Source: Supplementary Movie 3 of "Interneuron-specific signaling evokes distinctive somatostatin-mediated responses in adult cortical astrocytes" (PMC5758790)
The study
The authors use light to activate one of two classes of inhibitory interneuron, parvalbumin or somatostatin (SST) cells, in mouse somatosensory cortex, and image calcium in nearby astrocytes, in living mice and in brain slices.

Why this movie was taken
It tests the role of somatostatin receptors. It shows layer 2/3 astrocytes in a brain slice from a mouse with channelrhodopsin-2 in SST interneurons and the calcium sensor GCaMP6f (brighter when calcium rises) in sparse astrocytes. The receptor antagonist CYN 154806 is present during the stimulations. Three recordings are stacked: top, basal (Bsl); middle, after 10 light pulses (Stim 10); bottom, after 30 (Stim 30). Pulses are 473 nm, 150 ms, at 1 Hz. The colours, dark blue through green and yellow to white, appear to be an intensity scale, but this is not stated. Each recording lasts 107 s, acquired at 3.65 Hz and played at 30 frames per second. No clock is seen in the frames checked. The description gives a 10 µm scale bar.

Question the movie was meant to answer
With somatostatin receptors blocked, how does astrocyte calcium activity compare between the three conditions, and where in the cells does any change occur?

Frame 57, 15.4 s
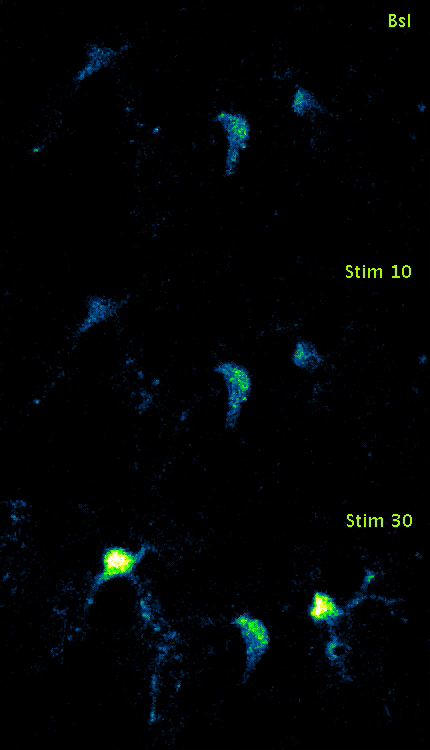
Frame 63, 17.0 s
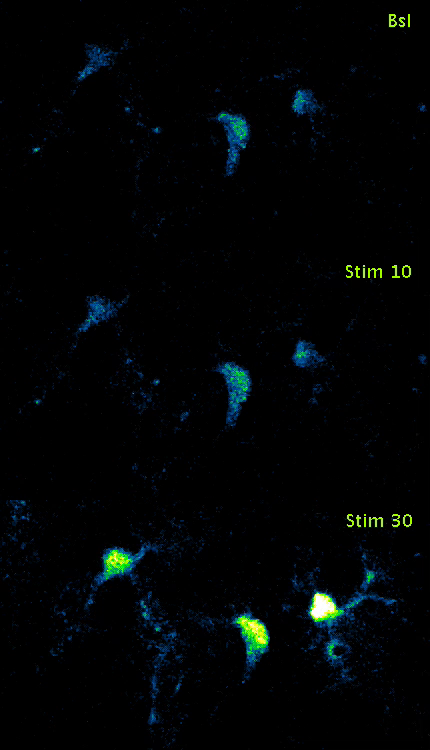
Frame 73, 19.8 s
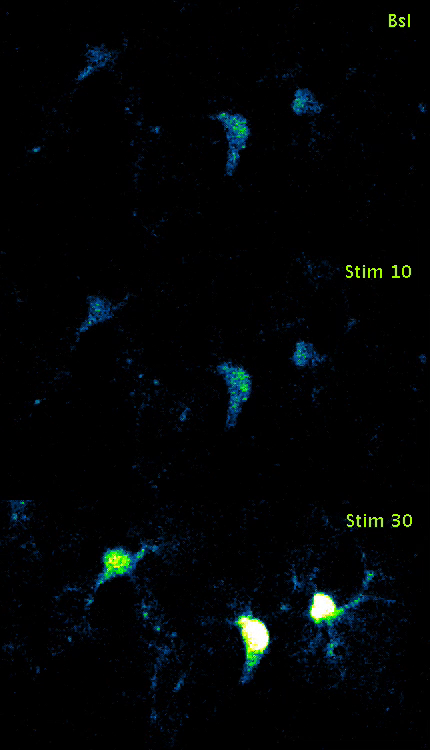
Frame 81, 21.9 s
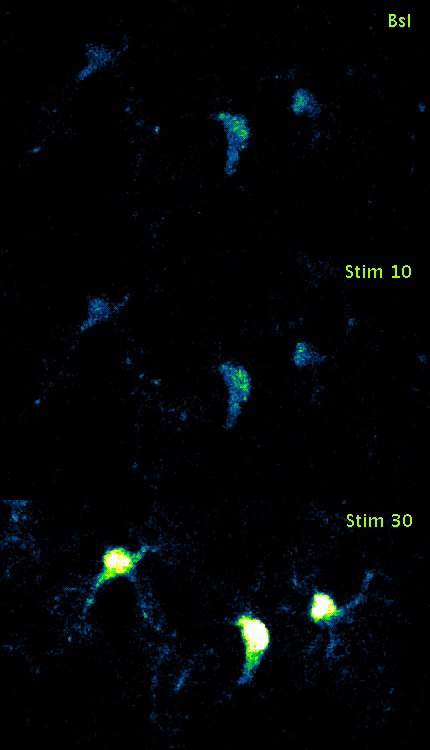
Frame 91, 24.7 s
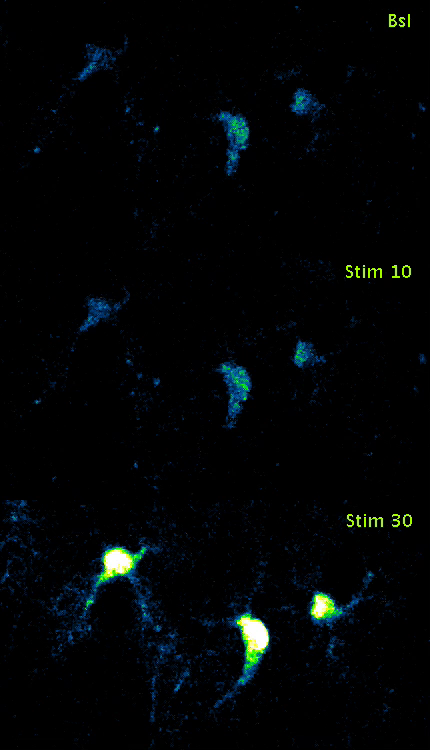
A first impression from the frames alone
Separate astrocyte processes seem to join recurring field-wide rounds of calcium activity about 20 to 30 s apart. The notes describe cells cycling on their own schedules, but process onsets line up across the field. The distant patch lights from about 14, 34.6, 58.7 and 88 s. The crescent-shaped cell or its tail process becomes active at about 14.3, by 37, at 58 to 60.9 and at 88.6 s. The second cell's processes become active at about 11 to 12, 30 to 31, 58.7 and 88 to 90 s. The patch matches the crescent-shaped cell whether that round starts in the tail (37 and 58 s) or the body (14 and 88 s), which argues against one fixed conduction path. Inference: a shared slow drive (diffusing ATP, ambient GABA, network activity, or IP3 spreading through gap junctions) may reach many processes, while each soma responds on its own terms. The crescent-shaped cell's second surge, with tail activity at 22 to 23 s, has no new patch onset, only a patch peak near 22 s. Four rounds in one field could also be chance.

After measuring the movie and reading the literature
Three astrocyte sites rise in step
In one brain-slice recording after strong stimulation of somatostatin neurons, a clump of astrocyte processes, one astrocyte body and one branch of another rise at related times in four rounds, but the other sites do not join every round and chance alignment of cells that are all slowing down is not excluded.

The tests that would settle this are missing: there is one field, no neuronal recording and no drug test of coupling. What follows is about timing only.

After 30 light pulses with somatostatin receptors blocked, astrocytes in this slice show repeated calcium rises. The first reader proposed rounds shared across the field. Three of six territories fit. The upper-left patch rises at 13.7, 34.0, 57.1 and 87.2 s. The body of the crescent-shaped astrocyte follows in 4 of 4 rounds by 2-5 s. The right astrocyte's upper branch rises within 4 s of the patch in 4 of 4 rounds, the last time depending on threshold. A correlation map based on the patch picks out these territories. The reader was right that the crescent's tail leads its body in rounds 2 and 3 only. The same sites stay near rest at baseline and after 10 pulses.

The round is not field-wide. The left astrocyte's soma joins 0 of 4 rounds, the bottom-right processes 1, the vertical process and rod 2 each. Across 15 regions 25 of 60 onsets fall near a patch onset against 18 expected (p=0.09).

Is the alignment coupling? Intervals lengthen in every unit measured, even the out-of-phase left cell. If cells share one slowing response, matching phases come cheaply: at least one of four units would match all four patch onsets with probability 0.29. Several results lean the other way. The crescent's steady lag has probability 0.08 for any of four units. Its trace correlation with the patch is borderline after correction for all pairs (p=0.06), while the right cell's is not notable (0.65). Mean correlation over all 15 pairs exceeds shifted controls (p=0.013 and 0.002), though those controls remove the shared slowing. I favour similarly slowing, independent cells at about 55%, with selective coupling or a shared drive still open.

Drift is negligible. The dimmest pixels co-vary faintly with the patch, at under 2% of its amplitude, and this mostly disappears away from active structures, so brightness does not explain the rounds. Movies 1 and 2 each centre on one astrocyte and cannot test repetition.

The parts of the paper I read, with Figs 1, 3, 6 and 8, report repeated rises and the need for 30 pulses, not timing between cells. Patchy multi-cell astrocyte responses to GABA are known (PMC11062919). Left as new is only the repeated order among two or three sites in one field. Many fields and interval-preserving controls come next.

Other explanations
1. Selective coupling of patch, crescent and perhaps right branch (gap junctions, ATP, another messenger), about 27%. For: steady patch-to-crescent lag and borderline corrected correlation. Against: the right branch leads the patch by about 3-4 s in round 2 and, depending on threshold, in round 4, while the crescent follows; 0 of 272 blocks between them join; corrected p for the right cell is 0.65. Spread out of focus or through unlabelled cells is possible. Untested by drugs.

2. Shared slow drive (network activity, ambient GABA) answered by some cells, about 13%. For: excess mean correlation across all pairs; the right branch is near zero lag though far away. Against: left cell joins 0 of 4 rounds, bottom-right 1 of 4. Responses to SST-cell stimulation persist with glutamate receptors blocked in the paper, though that was without CYN.

3. Brightness, focus or drift artefact, under 3%. For: dimmest 40% of pixels co-vary with the patch. Against: that change is under 2% of patch amplitude, mostly vanishes away from active structures, drift is 0.2 px or less, and the left cell does not follow.

4. Patch belongs to the crescent or right cell, about 2%. Against: about 275 px away, with another astrocyte between. Its parent cell is off-screen.

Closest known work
PMC11062919 (opened, passages), nearest: in cortical slices brief GABA or glutamate uncaging on one astrocyte raises calcium across the local network, with heterogeneous timing, persistence dependent on Cx43, and no visible wavefront across cells. Same: GABA input, slice, GCaMP6f, patchy multi-cell response. Different: uncaging rather than SST interneurons, no SST-receptor block. What would be left as new: repeated fixed-order timing among particular sites, seen here in one field and not established as more than chance.

PMC387267 (opened, passages): coordinated astrocyte calcium in rat cortex in vivo, stronger with neuronal bursting. Different: spontaneous or bicuculline.

PMC5519671 (opened, passages): recurrent synchronised astrocyte activity in slow waves, reduced by gap-junction block. Different: in vivo, tied to UP states.

PMC9102536 (opened, passages): SST interneurons activate astrocytes, with ATP/adenosine release. No cross-cell timing seen.

PMC6185912 (not opened, abstract opening only): hippocampal astrocytes detect SST interneurons.

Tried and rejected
Rounds joined by the whole field: rejected (left cell 0 of 4 rounds). Single wave from the patch: rejected (silent ground between; right branch can lead). My earlier statement that low-signal areas do not follow was too strong and is withdrawn: a check found weak co-variation, mostly removed by excluding pixels near active structures. The first pair test in a check had a floor of about 0.11 because shifts near zero counted as matches; a check excludes them. Shifting each 8-px block alone gave 0.43 against 0.07 but neighbouring blocks share a cell. Shifting five territories gave p=0.007 (0.0015 without the left cell); this went against my reading, but its detector was too permissive (over 2,300 'events' at baseline) and slowing was not preserved. Pairwise block correlations in Movies 1 and 2 (0.03-0.10) say nothing about timing between cells.

